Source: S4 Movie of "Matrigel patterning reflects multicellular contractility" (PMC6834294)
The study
The authors film several cultured cell types (endothelial cells, fibroblasts and epithelial carcinoma cells) after seeding on a layer of Matrigel, a soft extracellular matrix gel. They analyse the images, compare them with a computational model of cells and their surrounding matrix, and test the role of non-muscle myosin II using inhibitors and the protein S100A4.

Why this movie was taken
It is one of a set showing the basic assay in different cell types. Here the cells are HT29 human colon adenocarcinoma cells, with no inhibitor mentioned, seeded at 2400 cells/mm2. It is a single view in phase contrast with a 10x objective; there are no fluorescent markers. Images in the study were taken every 10 min and often stitched into mosaics, so straight seams may be visible. The printed clock runs from 0 h to 20 h (the caption says 22 h) over 61 frames, so about 20 min per frame if evenly spaced. Scale bar 500 µm.

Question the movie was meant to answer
How does the arrangement of HT29 cells on the gel change, if at all, over about a day, and does the gel itself move?

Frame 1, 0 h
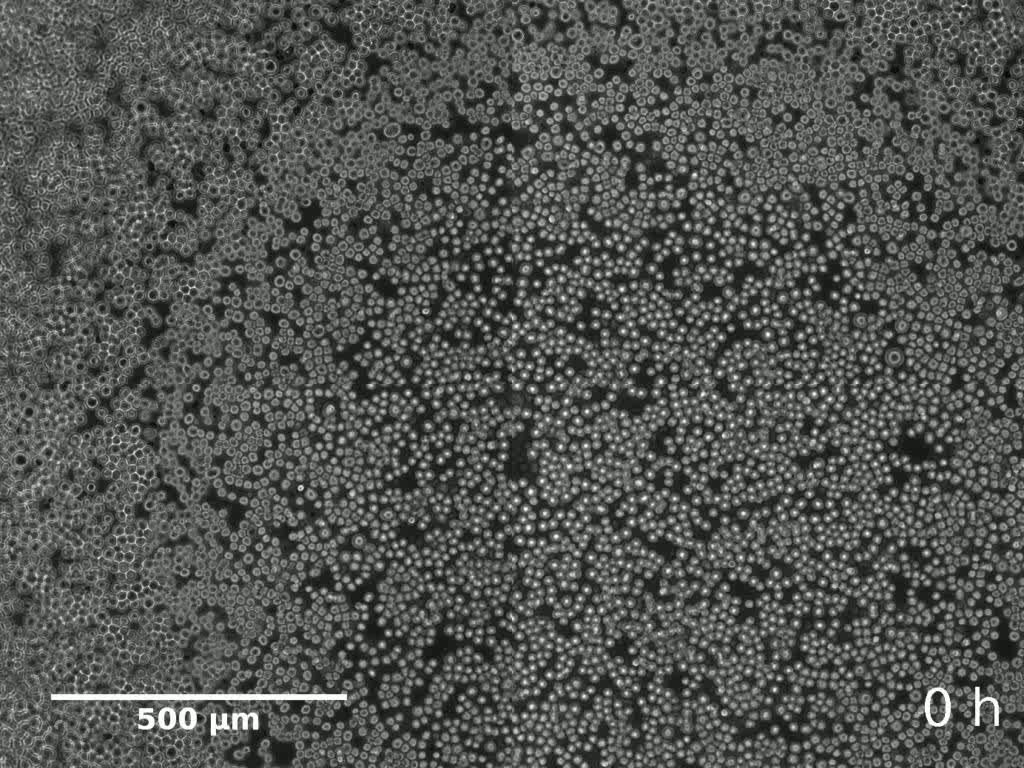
HT29 colon carcinoma cells have just settled on Matrigel, a soft gel rich in laminin and collagen IV, and have not yet organised into a tissue. Nearly every cell is still a separate, round, phase-bright body about 15 µm across, without visible protrusions or flattening, as expected of cells that have barely begun to adhere. They form a crowded, almost continuous single layer broken by small irregular gaps, which probably reflect chance settling rather than active sorting. The cells toward the left look ring-like or honeycombed most likely because the gel surface curves out of focus, so I would not read them as a different cell state.

From other work, such cells grip the matrix through integrins and join one another through E-cadherin, while non-muscle myosin II pulls on the actin cortex linked to both. The layer could therefore spread, compact into epithelial islands, or, if traction exceeds the gel's resistance, drag the matrix along and gather cells into cords or clumps.

The assay asks which of these happens over about a day. The gel itself is unlabelled, so its motion must be inferred: neighbouring cells carried together over long distances would suggest moving matrix, whereas local rearrangement would suggest cell-cell adhesion or crawling.

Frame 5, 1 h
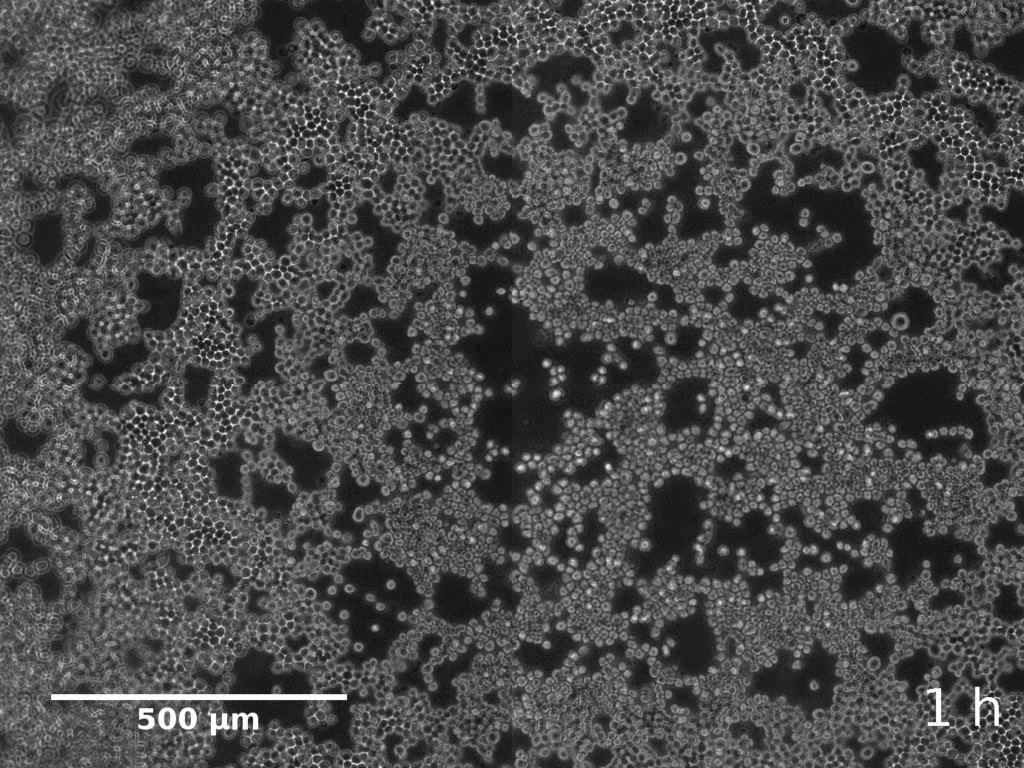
The HT29 layer is breaking up into a connected network of dense cell patches while the cells travel together over the gel, and it does so without spreading. Several chance gaps from seeding act as starting points: the one near the right side grows from roughly 70 µm to nearly 200 µm across, the central one merges with its neighbours, and cell-free area rises from a few percent to about a fifth of the field, fastest toward the end of the hour.

Most of the field also shifts the same way by about 60 µm, speeding up from about 5 to nearly 30 µm per 20 min as the gaps open. The shift is unequal: cells on the left lag, and neighbours up to roughly 150 µm apart share their local deviations. Stage drift could add a uniform part, but not these differences.

The cells are still round, with no visible lamellipodia, so such fast shared motion is hard to explain by crawling. Myosin-driven pulling on a soft gel that carries the cells along fits better, with early cadherin contacts probably holding patches together, though local clumping also contributes. The honeycomb look now appears in other regions, supporting focus as its cause.

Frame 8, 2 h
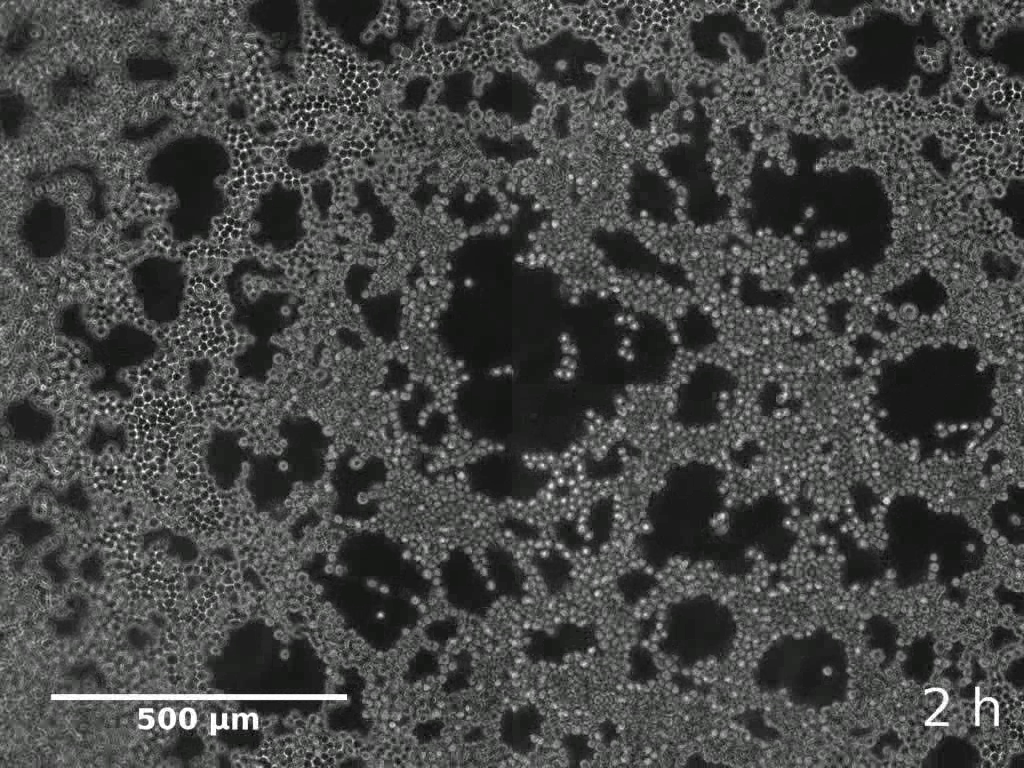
The HT29 cells now behave as a cohesive, contractile sheet: gaps widen and round up while the cells between them pack more tightly. The central opening has grown to nearly 400 µm across, and several others have merged or smoothed their ragged edges. Rounding suggests tension shared between neighbours, probably through cadherin junctions and cortical actomyosin. The cells remain round, so compaction is still proceeding without visible spreading.

The stragglers offer the best clue to gel motion so far. Three small groups in the central opening largely keep their internal arrangement while separating from one another, the outer two by roughly 60 µm at a fairly steady 20-25 µm per 20 min. They also shift together toward the upper rim, but much of that belongs to a field-wide shift of about 25 µm that is slowing and could include stage drift. Uniform drift would not separate the groups, and groups moving this coherently do not look like independently crawling cells. The cell-poor gel beneath them is probably being stretched toward the contracting bands, although unmarked gel leaves this an inference.

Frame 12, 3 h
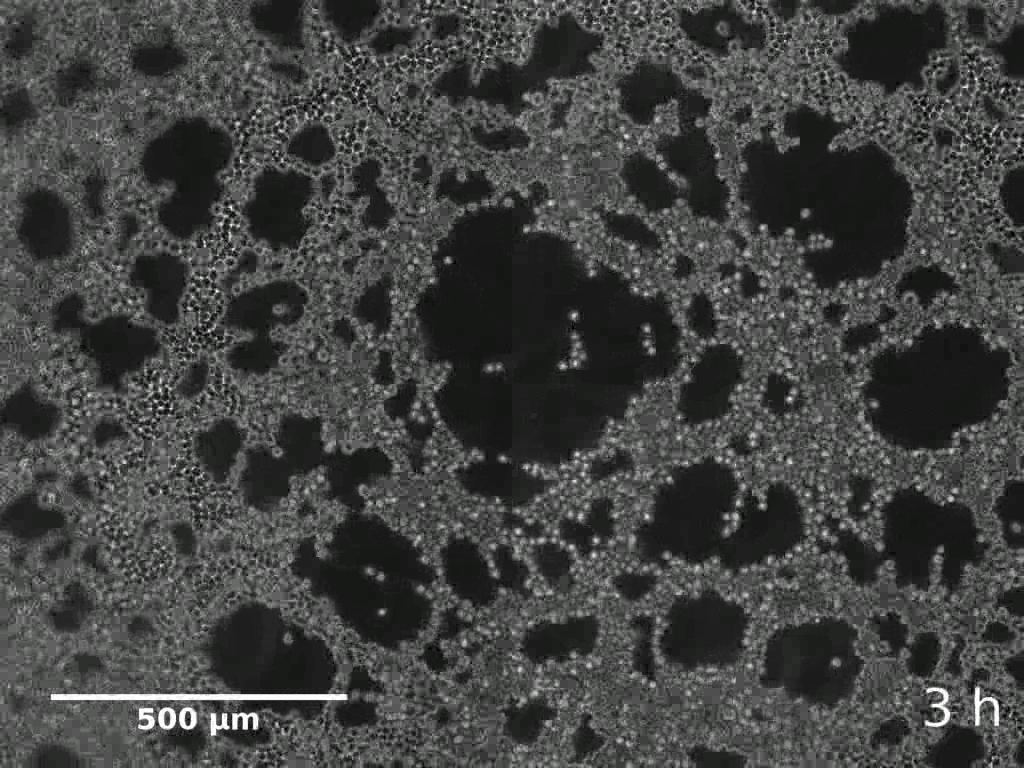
The HT29 sheet keeps contracting, and large openings now grow at the expense of small ones. The central opening has rounded up and widened to about 440 µm, while some small gaps beside it have narrowed. Tension is probably shared through the packed bands, so expansion of one opening squeezes the cells and gaps next to it.

The stragglers strengthen the case for a moving gel. Those in the central opening diverge steadily: the outer ones shift about 45-50 µm toward opposite rims, the inner ones only 15-20 µm, and one short chain lengthens. Displacement that increases with distance from the centre is what a stretching substrate would produce, although outward crawling remains possible because the gel is unmarked. The outer groups now separate at about 13 µm per 20 min, roughly half the rate of the previous hour, and the field-wide shift is dying away too, so pulling is slowing but has not stalled. The cells still show no obvious spreading.

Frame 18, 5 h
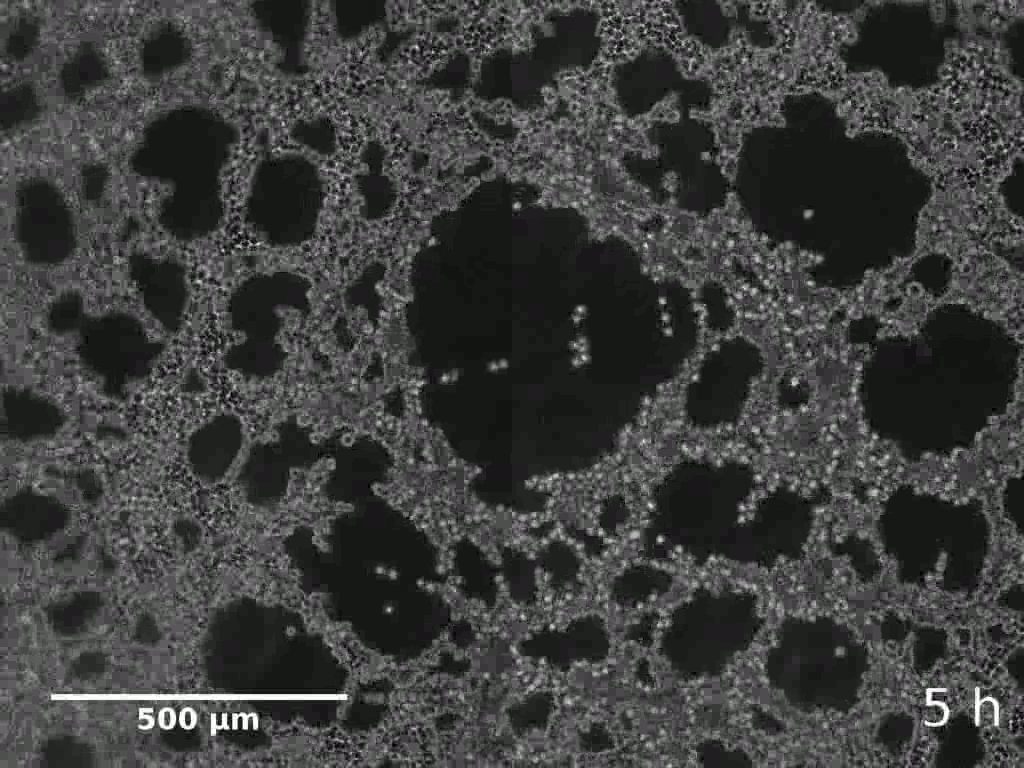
The HT29 network keeps coarsening, but more slowly. The central opening widens from about 440 to 490 µm over these two hours, and early on it breaks through a thin bridge of cells into the gap below. Several small gaps nearby shrink or close. A narrow bridge has few junctions and anchorages to share the load, so it is a likely place for failure, while cells in the thicker bands are pressed together.

The stragglers now tell a more mixed story. On the right they move about 20 µm farther from the central chain, as continued gel stretch would predict. On the left, the spacing between chain and pair hardly changes, and the rim withdraws past a small group it leaves behind. There, rim cells probably slide or peel off the gel as the sheet compacts, so the uniform stretching I inferred at 3 h no longer fits the whole opening. The stragglers remain round and show no obvious spreading.

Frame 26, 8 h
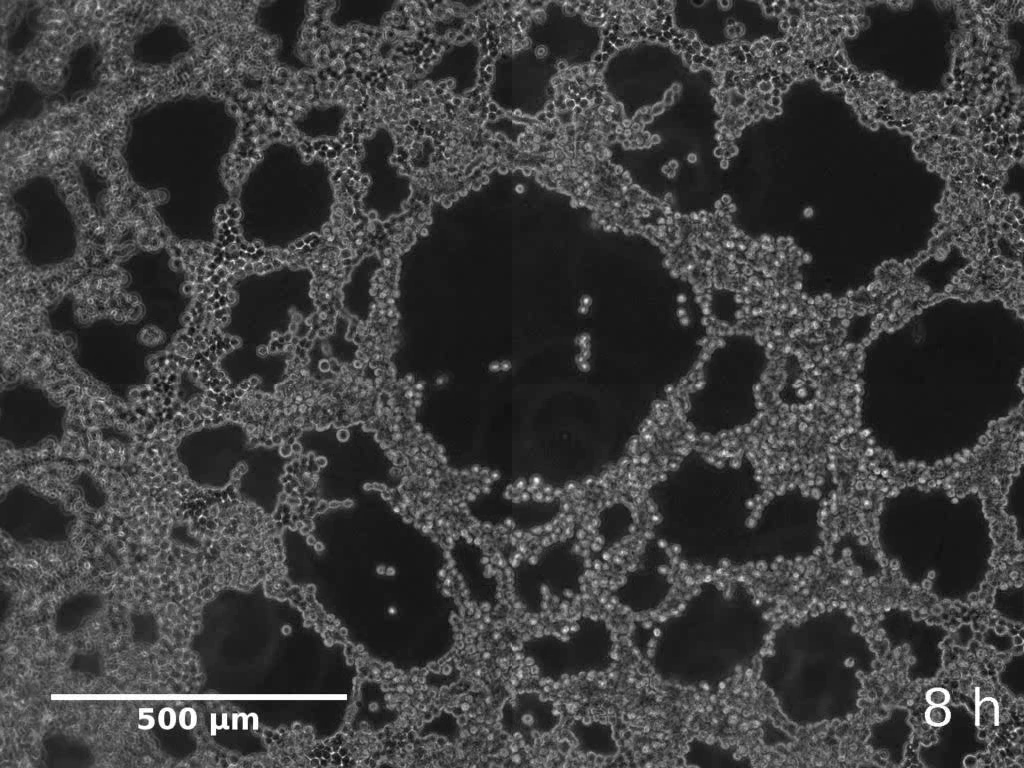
The HT29 network is settling: contraction continues at a much lower rate, and remodelling is now concentrated in its thinnest walls. The central opening widens only about 20 µm in three hours. Around 7 h the thin wall between the two upper-right openings parts, and smaller gaps on the left and below the centre also merge. Elsewhere a finger of cells inside a right-hand gap is drawn back into the rim, and single-file strands persist, suggesting that cell-cell adhesion holds them together.

The break below the central opening is not simply widening: its two ends approach from roughly 75 µm to within about 20 µm. Local compaction or renewed adhesion could do this.

The stragglers suggest residual gel stretch, mainly on the right, where one trio moves about 20 µm farther from the central chain. The chain-to-pair spacing barely changes, so contractile pull and gel resistance are probably near balance there. Sharper focus makes individual cells more distinct, so this should not be read as lost cohesion; they still look round.

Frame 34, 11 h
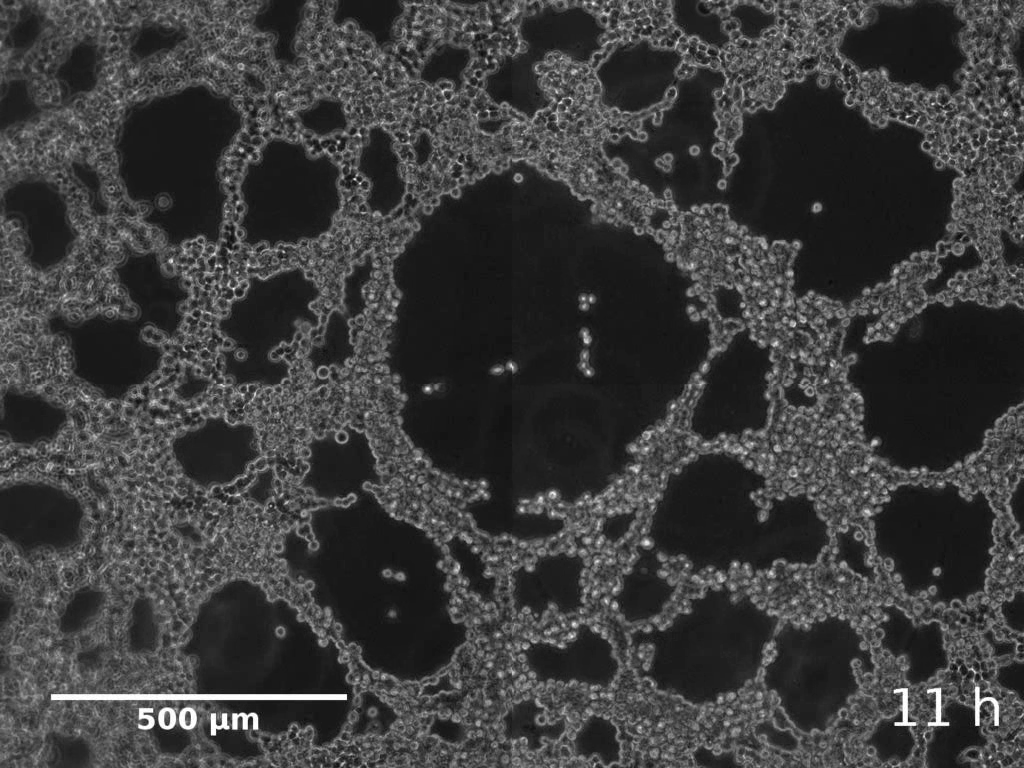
The HT29 network holds its overall pattern while slow contraction keeps thinning its weakest walls. The wall at the central opening's lower right narrows progressively from several cells to about one or two across, yet stays unbroken, so cadherin junctions are probably carrying tension along it. The small gap below it is drawn out into a slit, and the two-lobed opening nearby becomes rounder. The central opening gains about 25 µm, partly because that wall is thinning.

The free ends below that opening separate steadily again, from about 20 to 50 µm, so their earlier approach was not lasting re-adhesion.

An isolated pair that had split off the upper end of the straggler chain becomes three cells at about 10 h, with no neighbour near enough to join it. One of the pair has probably divided, so growth continues on the gel.

The rest of the chain and the middle pair hardly shift relative to each other, whereas the right-hand trio moves roughly 15 µm outward with the rim and the leftmost group shifts by a similar amount toward its rim. Any remaining gel displacement is therefore probably strongest near contracting walls, although direct pulling or crawling could also explain it.

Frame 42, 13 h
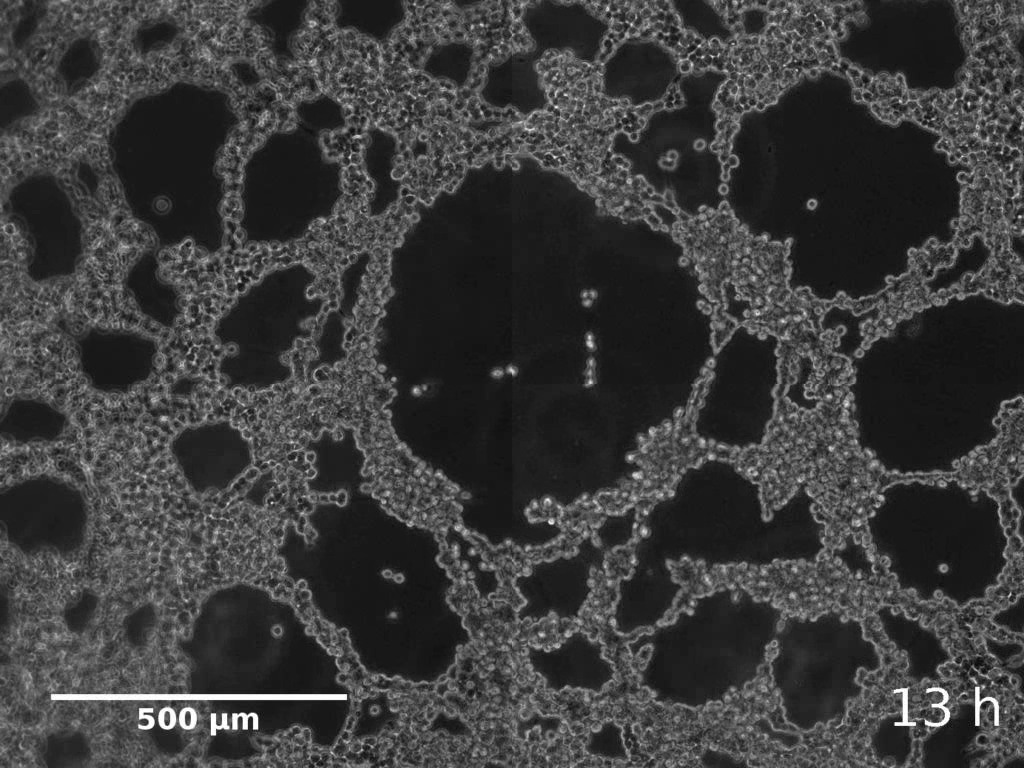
The HT29 network remains under tension. Its walls are being drawn into strands, and free ends recoil into compact clumps. The wall at the central opening's lower right thins at its upper end to about one cell across, most clearly late in the interval, and stays unbroken. Its cells look stretched along the strand, so their junctions, probably cadherin-based, appear to hold while the cells deform. The free ends below the opening separate from about 50 to 100 µm, and the right one rounds up, as expected of a contractile, cohesive cell mass that has lost its counter-pull.

The thick junction to the right of that wall is also opening from within, leaving a narrow strand beside the slit, so thick regions yield as well as thin ones.

The central opening gains roughly 25 µm, mainly on its left. The leftmost stragglers shift about 20 µm that way while the middle pair hardly moves, consistent with local gel stretch near the rim, though crawling remains possible.

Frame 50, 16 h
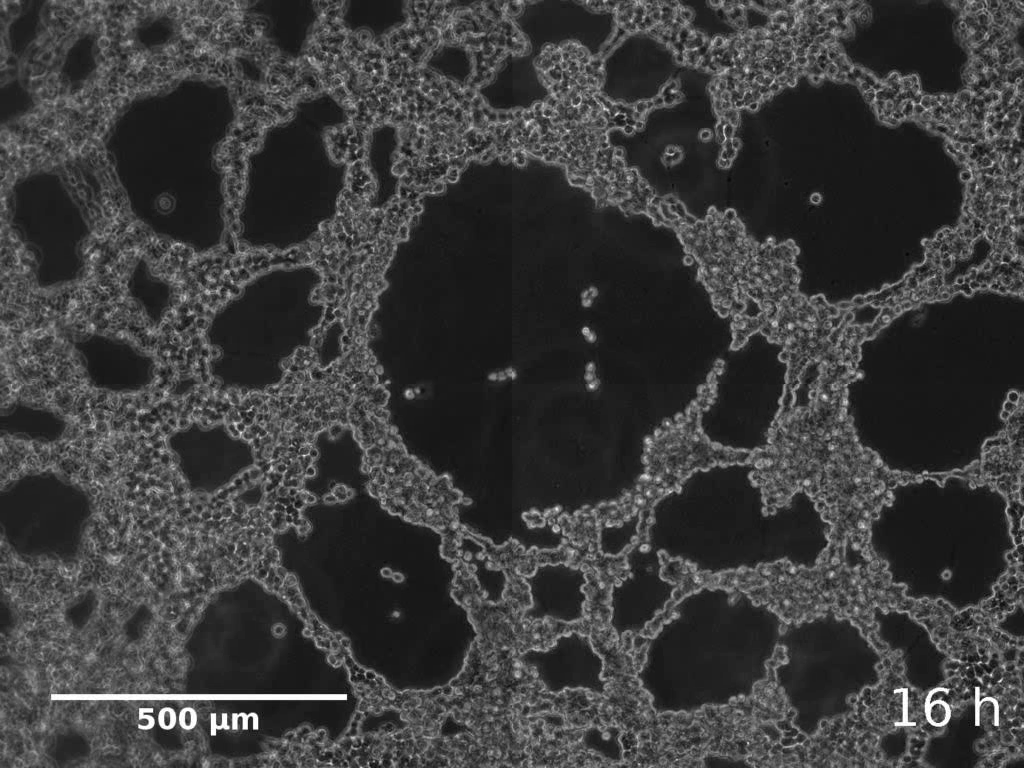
Tension now exceeds what the thinnest HT29 links can carry. The one-cell-wide wall at the central opening's lower right breaks near its upper end early in the interval, joining that opening to the slit-shaped gap beside it. The facing edges are soon about 35 µm apart, then separate no further. The lower stump stays extended as a beaded strand, so gel adhesion probably holds it, unlike a free elastic cord that would collapse into its base. The strand hanging into the upper-right opening does shorten and thicken, by roughly 45 µm. A thin dark line now runs across the bare gel from its tip toward the rim it once joined, possibly aligned matrix or a cell residue.

Thicker walls split internally instead: cells in the right-hand junction and in an upper-left wall now form parallel strands, probably aligned with tension.

The middle straggler pair becomes three cells shortly before 15 h, probably by another division. The straggler chain divides into two clumps while its outer ends move little, which cells pulling together locally explain better than large-scale gel stretch. The leftmost pair shifts only about 10 µm rimward, so any remaining gel motion there is small.

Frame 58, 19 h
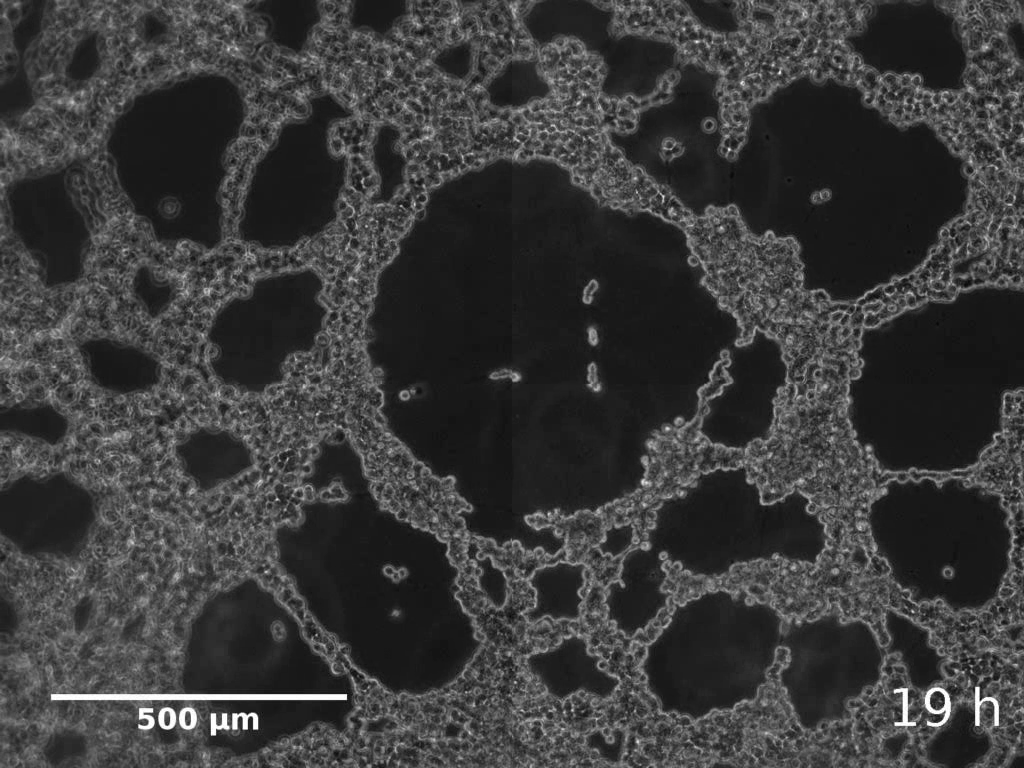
The HT29 network has nearly reached mechanical balance: its main walls and openings keep their layout, and the central opening gains only about 10-15 µm. Cells in the right-hand junction close most of the slits between their parallel strands, so internal splitting was not a lasting step toward rupture there.

The broken wall's lower stump does not recoil. It thins into a kinked chain whose tip extends, narrowing the gap from about 30 to 20-25 µm, which supports gel anchorage and perhaps some crawling, while the intact one- to two-cell strand farther right still spans its gap.

Division continues. Late in the interval an isolated cell in the upper-right opening becomes a touching doublet with no neighbour nearby to join it, and one cell of a pair in the lower-left opening is replaced by two smaller ones.

Several straggler groups look smoother and more elongated, probably from tighter cell-cell contacts. They barely shift, except the leftmost pair, about 10 µm rimward. Two tiny specks on the bare gel of the upper-right opening, which are not cells, creep about 8-10 µm. If they are embedded, they report slow residual gel motion where large-scale movement has almost stopped.

